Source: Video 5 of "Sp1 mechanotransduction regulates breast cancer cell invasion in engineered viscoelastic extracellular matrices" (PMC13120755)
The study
The authors embed mammary and breast cancer cells in 3D alginate-collagen I hydrogels whose stiffness, stress relaxation and collagen density can be set independently, giving eight matrix conditions, and examine cell shape, movement and gene expression.

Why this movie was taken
It is part of the single-cell migration assay. MDA-MB-231 human metastatic breast cancer cells were stained with the membrane dye R18 (white) before encapsulation and imaged live by confocal microscopy on day 2 (10x air objective). The analysis used maximum projections of a 100 µm thick stack recorded over about 16 h. The file has no descriptive caption; from the text and video numbering the matrix is most likely soft (about 100 Pa), slow relaxing and high collagen (2 mg/ml), without drug treatment. Single panel, scale bar 200 µm. The printed clock runs from 0:00:00 to 0:01:06 over about 67 distinct frames, so it probably counts frames rather than real time; this would make the interval roughly 15 min.

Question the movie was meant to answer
How do individual cells behave over time in this matrix, in position and in shape?

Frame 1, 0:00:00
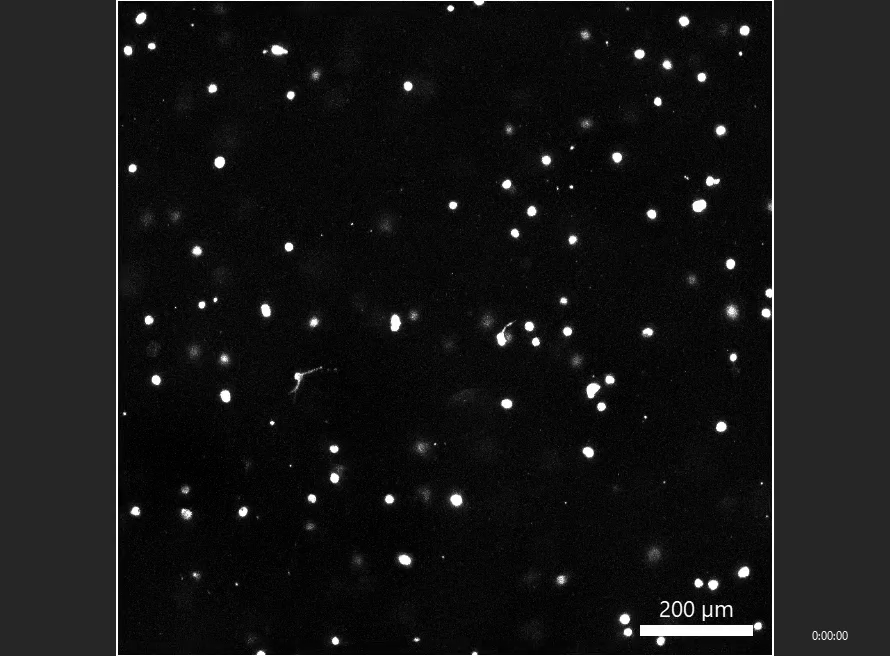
These MDA-MB-231 cells, metastatic and mesenchymal, are held singly in a network of two polymers. Alginate offers mammalian cells neither integrin ligands nor a backbone their proteases can cut; its mesh yields mainly as crosslinks rearrange under load, here probably slowly. Collagen I supplies fibres that integrins can grip. In other 3D matrices, such cells migrate by extending actin-driven protrusions, anchoring them on fibres and pulling the body and nucleus through with actomyosin, or by squeezing as rounded, weakly adherent cells. The movie asks which cells can do this when the gel is soft and collagen-rich but probably slow to flow. R18 marks membrane, so it reports outline and position, not adhesion or force.

On day 2 most cells are still round, compact bodies roughly 15–20 µm across and well separated, as expected if confinement or too little adhesion limits spreading. A few have broken symmetry: one small-bodied cell extends two thin processes, the longer beaded and continuing as separate dots some 70 µm from the body, and another sends out a single curved process of about 30 µm. The dots could be a thin protrusion crossing focal planes or membrane left by a retracting tail. Doublets may be daughters, touching neighbours or cells overlapping in projection. One frame cannot show who moves.

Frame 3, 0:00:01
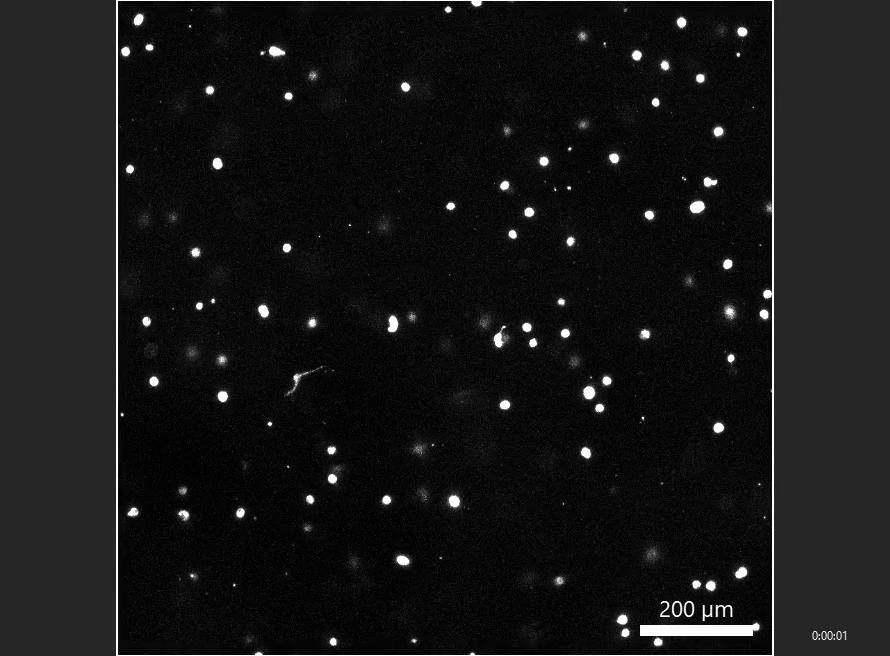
Over this interval, probably about 15 min, a few cells remodel their outlines while almost none travels: nearly all bodies shift together by a few micrometres, which is gel or stage drift rather than migration. The cell with the curved process pulls it in by roughly 10 µm, leaving a shorter stalk with a thickened tip. A weakly anchored protrusion would do this as actomyosin and membrane tension draw it back, although tilting out of focus could also shorten it.

The thin, branched cell instead stays extended. Its body becomes less compact, its lower process lengthens slightly, and the other looks continuous farther out, slightly favouring a real thin process over shed membrane for at least the nearer dots. Fibre-bound adhesions probably hold it open.

Near the trio of cells, one large lobed cell rounds into a smooth oval of about 20–23 µm. It may have lost adhesion or begun mitotic rounding; only a later division would tell. The round majority remains confined.

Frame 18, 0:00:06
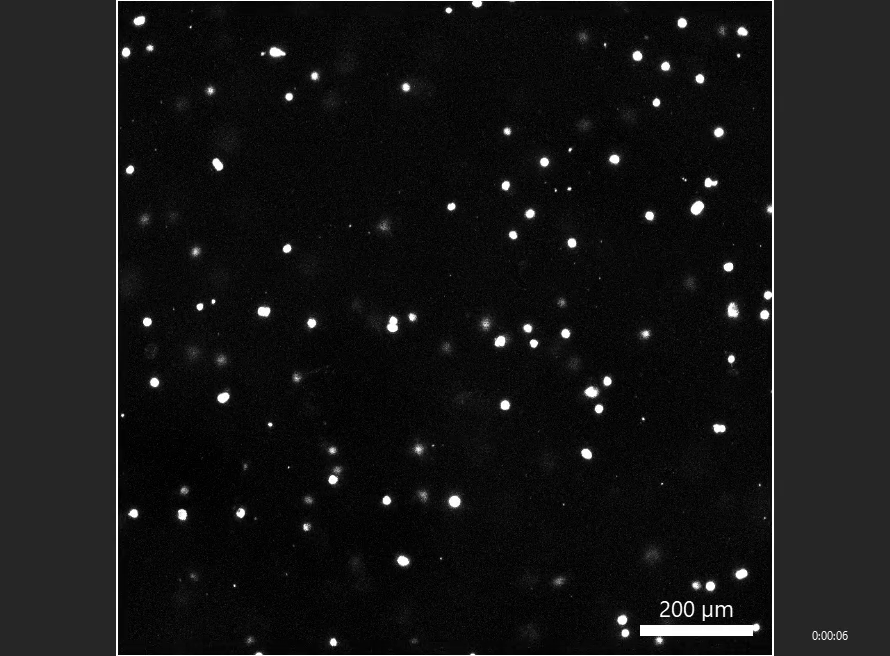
One of the two polarised cells truly gives up its extension over this interval, probably about 75 min, while the other is mostly lost from view. The cell with the short curved process takes it in within the first half and becomes compact and knobbly, as expected if its front never anchored firmly and cortical tension drew it back. The branched cell behaves differently. Its lower arm fades along its whole length without the tip first moving toward the body, the distal dots dim in place, and the body dims with them. A retracting arm should shorten before it vanishes, so the cell is more likely leaving the imaged depth, and this frame sequence cannot show that its adhesions failed. Other stationary cells fade or brighten too.

Toward the lower right, an isolated round cell becomes a two-lobed pair in one step near the end, and its width falls from about 18 to 15 µm. Two smaller bodies replacing one would do that, so cytokinesis is plausible, although R18 cannot show chromosomes. A round cell in the upper left lengthens and narrows over the same steps. The large oval cell in the trio turns lumpy without a visible division. Nearly all other cells keep their places: shape changes here without net migration.

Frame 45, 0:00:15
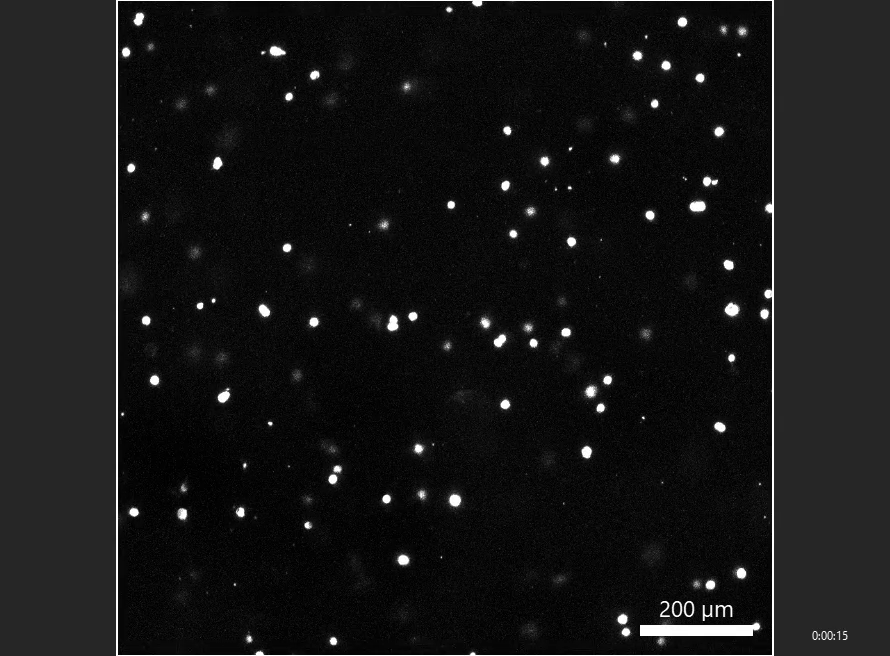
The cells turn and reshape within their pockets over this interval, probably about 2¼ h, but still do not travel. Several doublets reorient. The large oblique pair near the right edge first steepens, then swings through about 60° over the last six steps to lie nearly horizontally. The upper-left pair opens into two clear spheres joined at a neck, turns through more than 90°, and shortens again toward the end. Cortical contraction at the contact or weak traction on collagen could turn a pair without carrying it through the mesh, but so could passive rotation of a pair that sits loosely in its pocket.

The suspected new daughters at lower right stay two-lobed for most of the interval, then become a tilted, more compact oval. Renewed contact or rotation would explain this, so division remains plausible but unproven. The trio's large cell has not visibly divided, weakening mitotic rounding as the explanation, and it begins to dim.

The formerly branched cell loses its faint thread and grows no new arm that can be seen. Some stationary cells fade while others sharpen, which suits axial drift better than membrane loss or bleaching.

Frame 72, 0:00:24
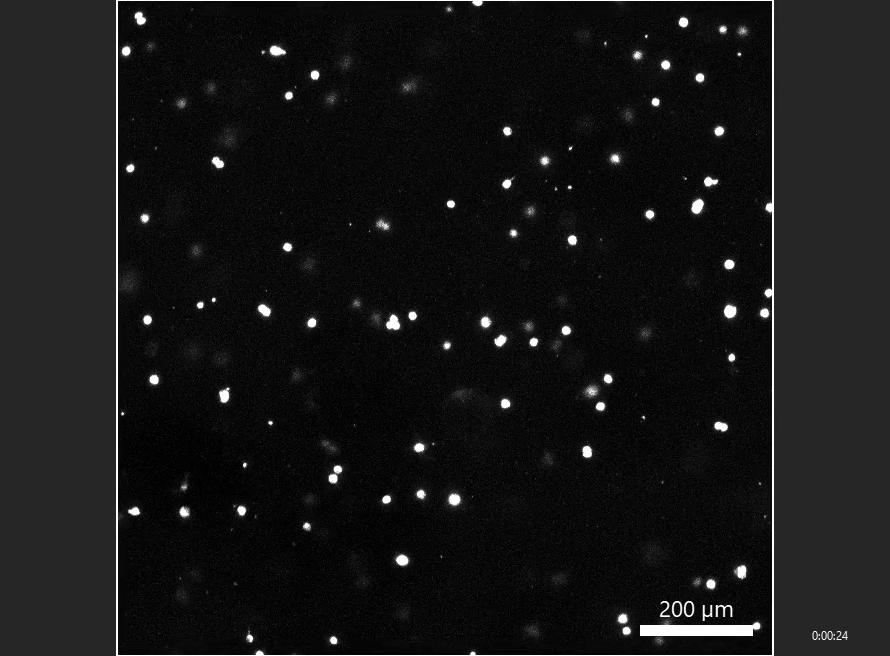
In the left part of mid-field, a vertical two-lobed pair becomes a cluster of three round bodies over this interval, probably about 2¼ h. Its lower lobe bulges sideways early, then separates into two bodies side by side beneath the upper one. Division of the lower cell would produce this, but a third cell turning out from behind it would look the same, because R18 shows neither chromosomes nor depth.

Other pairs keep turning and reopening in their pockets. The large doublet near the right edge swings back from horizontal to steeply oblique early on and stays near that angle, so its turning is episodic and reversible rather than persistently directed. The suspected daughters at lower right reopen from a compact oval into two lobes lying side by side, which supports two bodies. Below the trio, an oval cell becomes two-lobed early and its axis then turns; this could be division or an existing pair tilting into view.

In the upper centre, a round cell holds a fine process of roughly 10–15 µm over the last three time points, probably a new probe of the matrix, so protrusive activity has not ceased. No body follows a process or leaves its pocket. The trio's large cell dims and blurs, perhaps through axial displacement.

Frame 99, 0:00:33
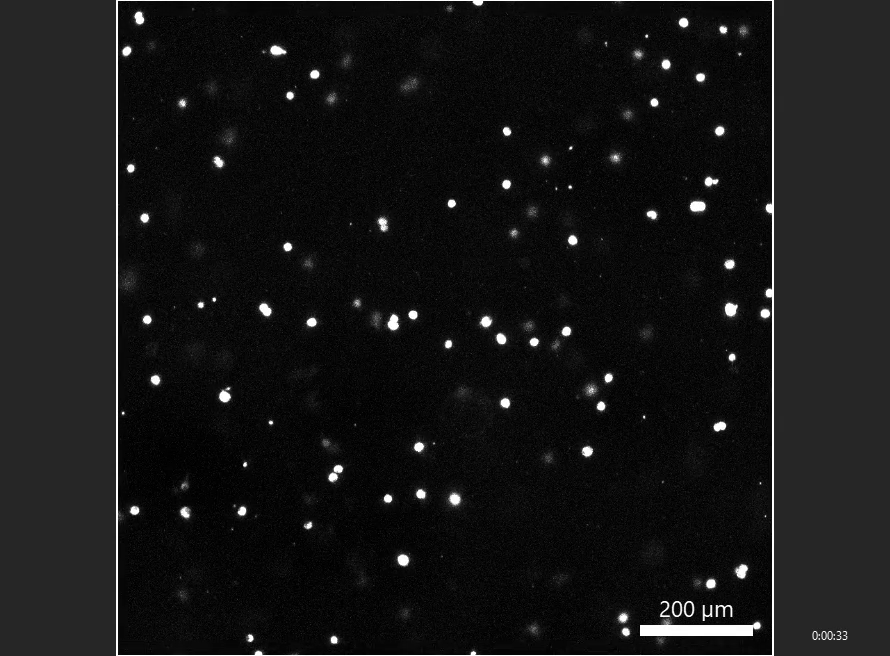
The cells keep reshaping without leaving their pockets for probably another 2¼ h. The large doublet near the right edge shortens into a compact, rounder body midway, then lengthens horizontally at the end. Cortical tension could be remodelling the contact between two cells, although a pair tilting through the depth axis and lying down again along a new direction would look similar, so this does not by itself show active contraction.

Two cells show how short-lived protrusion is here. The fine process in the upper centre disappears within one step and does not return, consistent with a probe that failed to anchor, though it may have left focus. A round cell just above the mid-field pair pushes out a blunt point of roughly 5–8 µm from about midway, holds it for probably an hour and has nearly lost it by the end, with no advance of the body.

The suspected daughters at lower right repeatedly tighten and reopen, and the mid-field pair left of them opens into two lobes before closing along a new axis. The oval below the trio shows no clear two-lobed outline, so lobing alone is weak evidence of division. The trio's large cell remains blurred, with no visible division.

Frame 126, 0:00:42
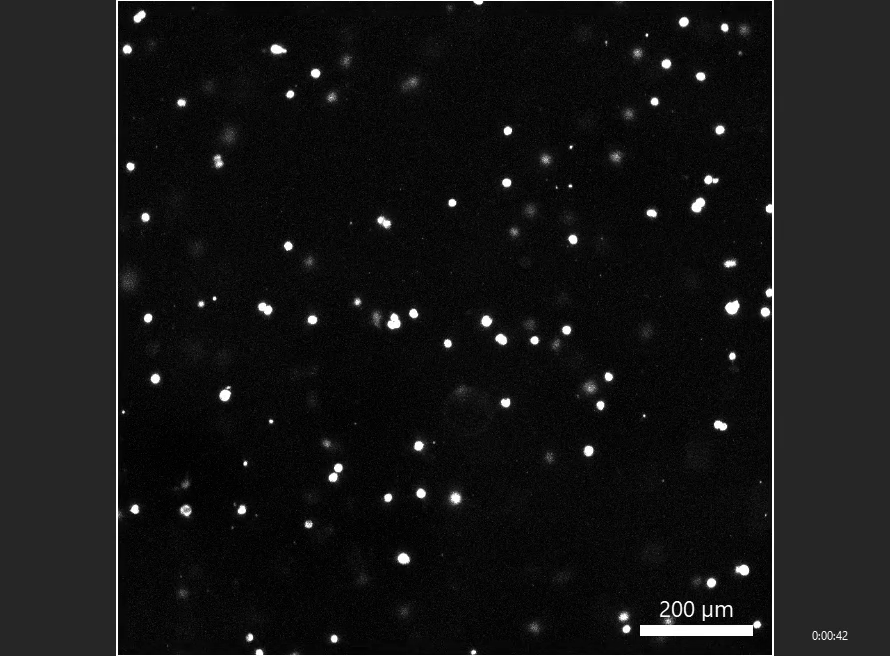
A cell just below the large right-edge doublet, round at every earlier time point, turns two-lobed early in this interval, probably 2¼ h long, and lies elongated at its end. Because it never looked paired before, division or fragmentation now competes seriously with an old pair tilting into view. Near mid-field, another rounded cell becomes a weakly two-lobed oval, where either reading is open.

The pairs keep turning on the spot. The large doublet swings from horizontal back to oblique within the first third and then steepens further. A pair in the upper left-central field turns from nearly vertical to oblique, and the suspected daughters at lower right close to a compact oval, then reopen on a tilted axis. Cortical tension or transient collagen grips could drive this, but a pair sitting loosely in a fluid-filled pocket could also rotate passively, so the turning does not prove force generation.

A large cell near the right edge bulges at one side, then at the opposite side, then at the first side again, as repeated blebbing or failed protrusion would do, and stays in place. A cell at lower left dims to a rim around a darker interior, as expected when R18 is mostly peripheral; this alone does not indicate death. The trio's large cell remains blurred.

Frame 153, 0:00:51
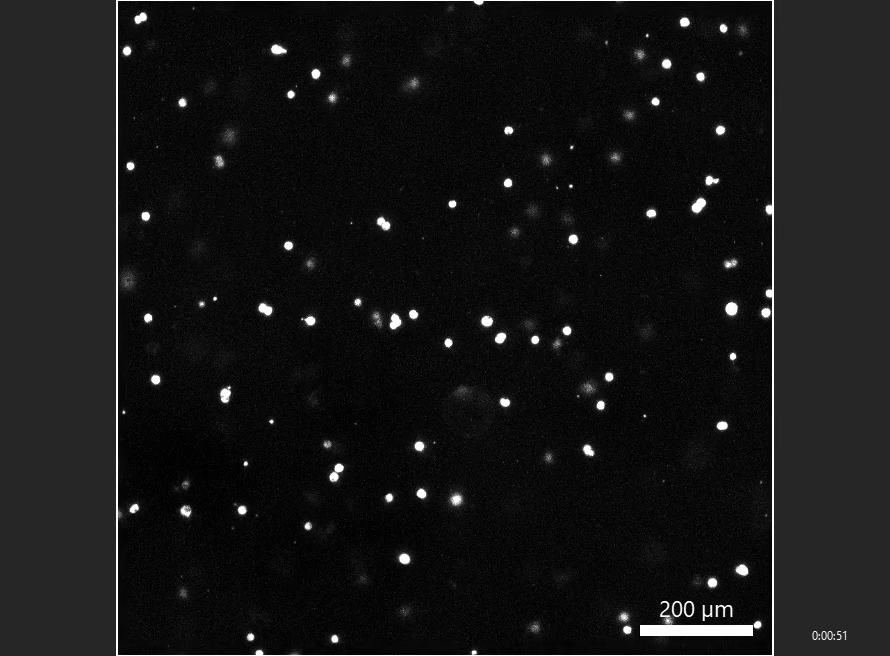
A rounded cell in the left-central field, just to the right of a stable pair, now probes the matrix. About halfway through this interval, again probably 2¼ h, it forms a blunt bud and then a thin process roughly 20 µm long, keeps that length for two time points, probably 15–30 min, and draws most of it back to a stub. Its body moves about 5–6 µm toward the process while its neighbours do not. Most of that advance comes before the thin process appears, while the front is still a bud, and the body slips back about 2 µm as the process shortens. A bulging, contracting cortex in a loose pocket therefore fits the timing at least as well as a grip on collagen that pulls the body forward, and no travel follows.

Below the trio, the round cell lengthens early, becomes irregularly two- and briefly three-lobed, and changes axis. Division is possible, but blebbing or a pair tilting into view would look similar.

The cell below the large right-edge doublet shows two lobes more clearly as it dims, favouring two bodies. The suspected daughters at lower right close again, while the large doublet stays oblique. The trio's large cell remains blurred and shows no clear division.

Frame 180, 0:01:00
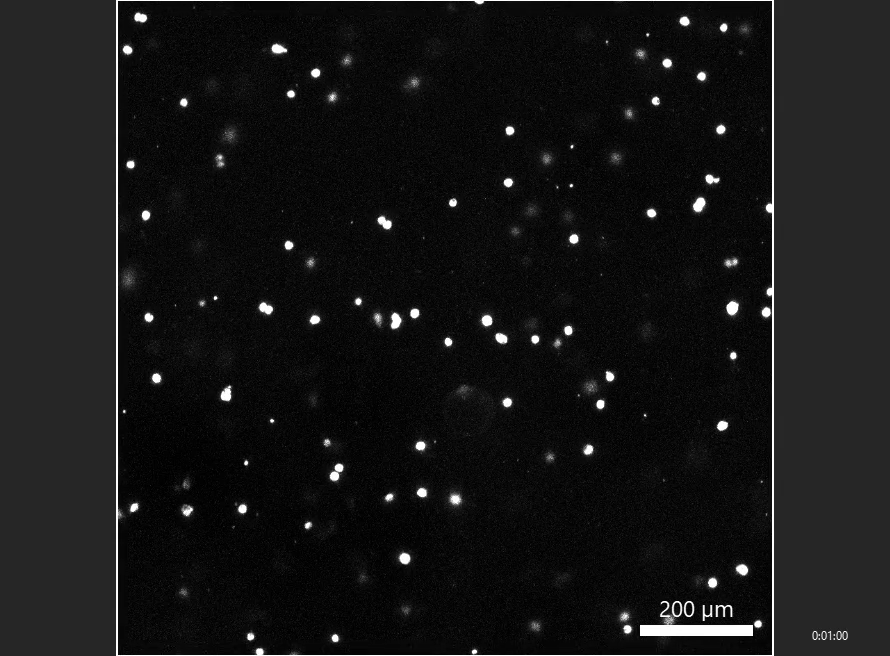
The cell that probed the matrix last time loses its remaining stub early, rests, and then shifts about 7 µm away from the side where the stub lay, roughly 4 µm of it in one step midway, while the neighbouring pair stays put. A failed adhesion letting the body spring back in its pocket would explain this, as would a loosely held cell slipping. Either way, it undoes the earlier advance and slightly overshoots it, so that probe did not become migration.

In the three-body cluster near mid-field's left, one cell holds a faint spike of some 5–8 µm for probably about 1½ h before it goes. This outlasts the other cell's long probe, yet the cluster does not move, so a protrusion that persists is not enough for travel here.

The irregular cell below the trio stays lobed through the first half and only then becomes a compact, slightly bean-shaped oval. This could be a retracted bleb or a pair turning toward end-on, so division is neither shown nor excluded. A mid-field pair turns through horizontal to the opposite tilt, mainly in the second half, and the suspected daughters tilt from horizontal to oblique. The rest remain round and in place, so confinement persists.

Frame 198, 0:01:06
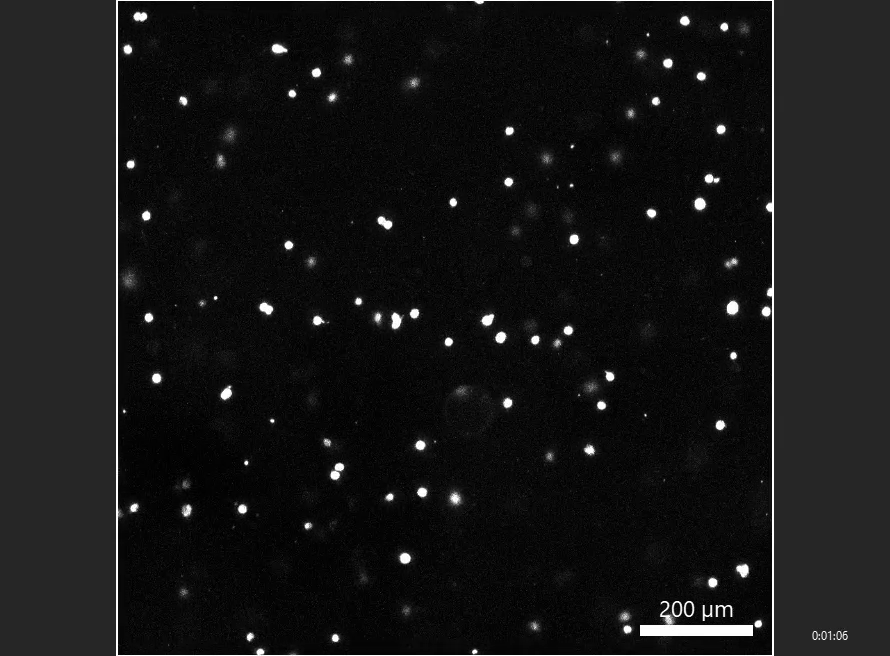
The cell that probed earlier does so again, now on its opposite side: a blunt bud appears three steps before the end and becomes a fine, beaded process about 15 µm long, so it has probably lasted 30–45 min when the movie stops. Its body moves some 4–5 µm the same way, beginning as the bud forms. Its protrusive machinery therefore still works, and what probably fails is lasting anchorage, though this new attempt cannot be judged. The three-body cluster nearby also shows a short spike again at the last time point.

The pairs continue to remodel in place for probably 90 min. The large doublet near the right edge steepens to nearly vertical, then closes into one round outline over the last two steps. The suspected daughters turn horizontal, then become compact, but stay smaller than the single round cell they began as, so division remains plausible without being proved. A cell below them to the left opens into two lobes for 30–45 min and closes again, as a large bleb or turning pair would. At lower right, another cell becomes lobed midway and stays so.

Over the whole recording, these cells mostly remain rounded, with changing outlines and brief failed probes but no sustained travel. A slow-relaxing mesh could explain that confinement, but testing it would need the other matrices.

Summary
These MDA-MB-231 cells sit singly or in small groups in alginate, which offers them no integrin ligands and which mammalian enzymes cannot degrade [PMC6175826], threaded with collagen I that they can grip. Migration would require a protrusion to anchor long enough for actomyosin to pull the body through the mesh. At 0:00:00 most cells are round, and two carry clear processes. By 0:00:06 (about 1.5 h, if frames are 15 min apart) one has withdrawn its process. The branched cell's arm fades without its tip drawing in while the body dims, so it probably leaves the imaged depth rather than retracting. About as many stationary cells brighten as fade, which fits axial drift.

From 0:00:06 to 0:01:06 pairs turn, compact and reopen in place, and one two-lobed pair becomes three bodies near 0:00:18. Short probes come and go on a few cells. A left-central cell extends a process around 0:00:48, moves back, and probes on its opposite side from 0:01:03. Over about 16.5 h no cell is seen to migrate. Weak or short-lived anchorage in a confining mesh is the probable reason, but the movie does not show adhesions or forces.

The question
In position, the answer is clear within the image plane. Of 99 objects present at the start, 70 could be followed throughout; after removal of shared drift their median net displacement is about 2 µm, and nine in ten end within 5 µm of their start. The assay can register movement: in Videos 3 and 4 of the same study, whose conditions the files do not state, median displacement over half the recording is 5–7 µm against about 1.4 µm here, and elongated outlines make up 20–27% against 3%. Depth movement is hidden by projection and confused with axial drift.

In shape, most cells stay round. Processes are few, mostly shorter than 20 µm, and last from about one step to 1½ h (0:00:22, 0:00:28, 0:00:48, 0:00:53, 0:01:03). In low-plasticity alginate–basement-membrane gels, MDA-MB-231 cells are likewise rounded, with short-lived protrusions and rare migration [PMC6175826]. Confinement is not the only candidate: in collagen gels with soft fibres they are also round and hardly migrate [PMC6853323]. One matrix cannot separate these, nor tell confined cells from inactive or dying ones.

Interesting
1. The left-central cell reverses its protrusion. Its process points away from mid-field at 0:00:48 and toward it at 0:01:06. Most of its 5–6 µm first advance precedes the thin process, so cortical bulging may move the body as much as any grip does. Polarity may be unstable because no grip lasts long enough to reinforce it. Confidence is moderate, from one cell. Imaging F-actin and paxillin with collagen reflection, then adding integrin β1-blocking antibody, would test this.

2. Pairs turn like a random walk rather than with direction. The large right-edge doublet's angle spreads from about 10° over one step to 31° over eight, whereas the left-central pair stays within a narrow range of angles after the first hour or two, as if held. By my estimate, thermal rotation of such a doublet free in watery fluid would reach some 25° per 15 min, so passive turning in a loose pocket cannot be excluded. Blebbistatin, with beads in the gel to track deformation, would separate the two.

3. Clear divisions are few among dozens of cells. The best candidates are the lower-right cell (round for an hour, then two-lobed in one step at 0:00:05 and smaller when compact thereafter), the cell below the large doublet (round for 8 h, mostly two-lobed from 0:00:34) and the cluster at 0:00:18. MDA-MB-231 cells on plastic commonly double in about a day or somewhat longer, so more might be expected in 16 h. Confinement may slow the cycle, or some cells may be dying. Confidence is low, because R18 shows no chromosomes. A FUCCI reporter with a death dye, compared between fast- and slow-relaxing gels, would test it.

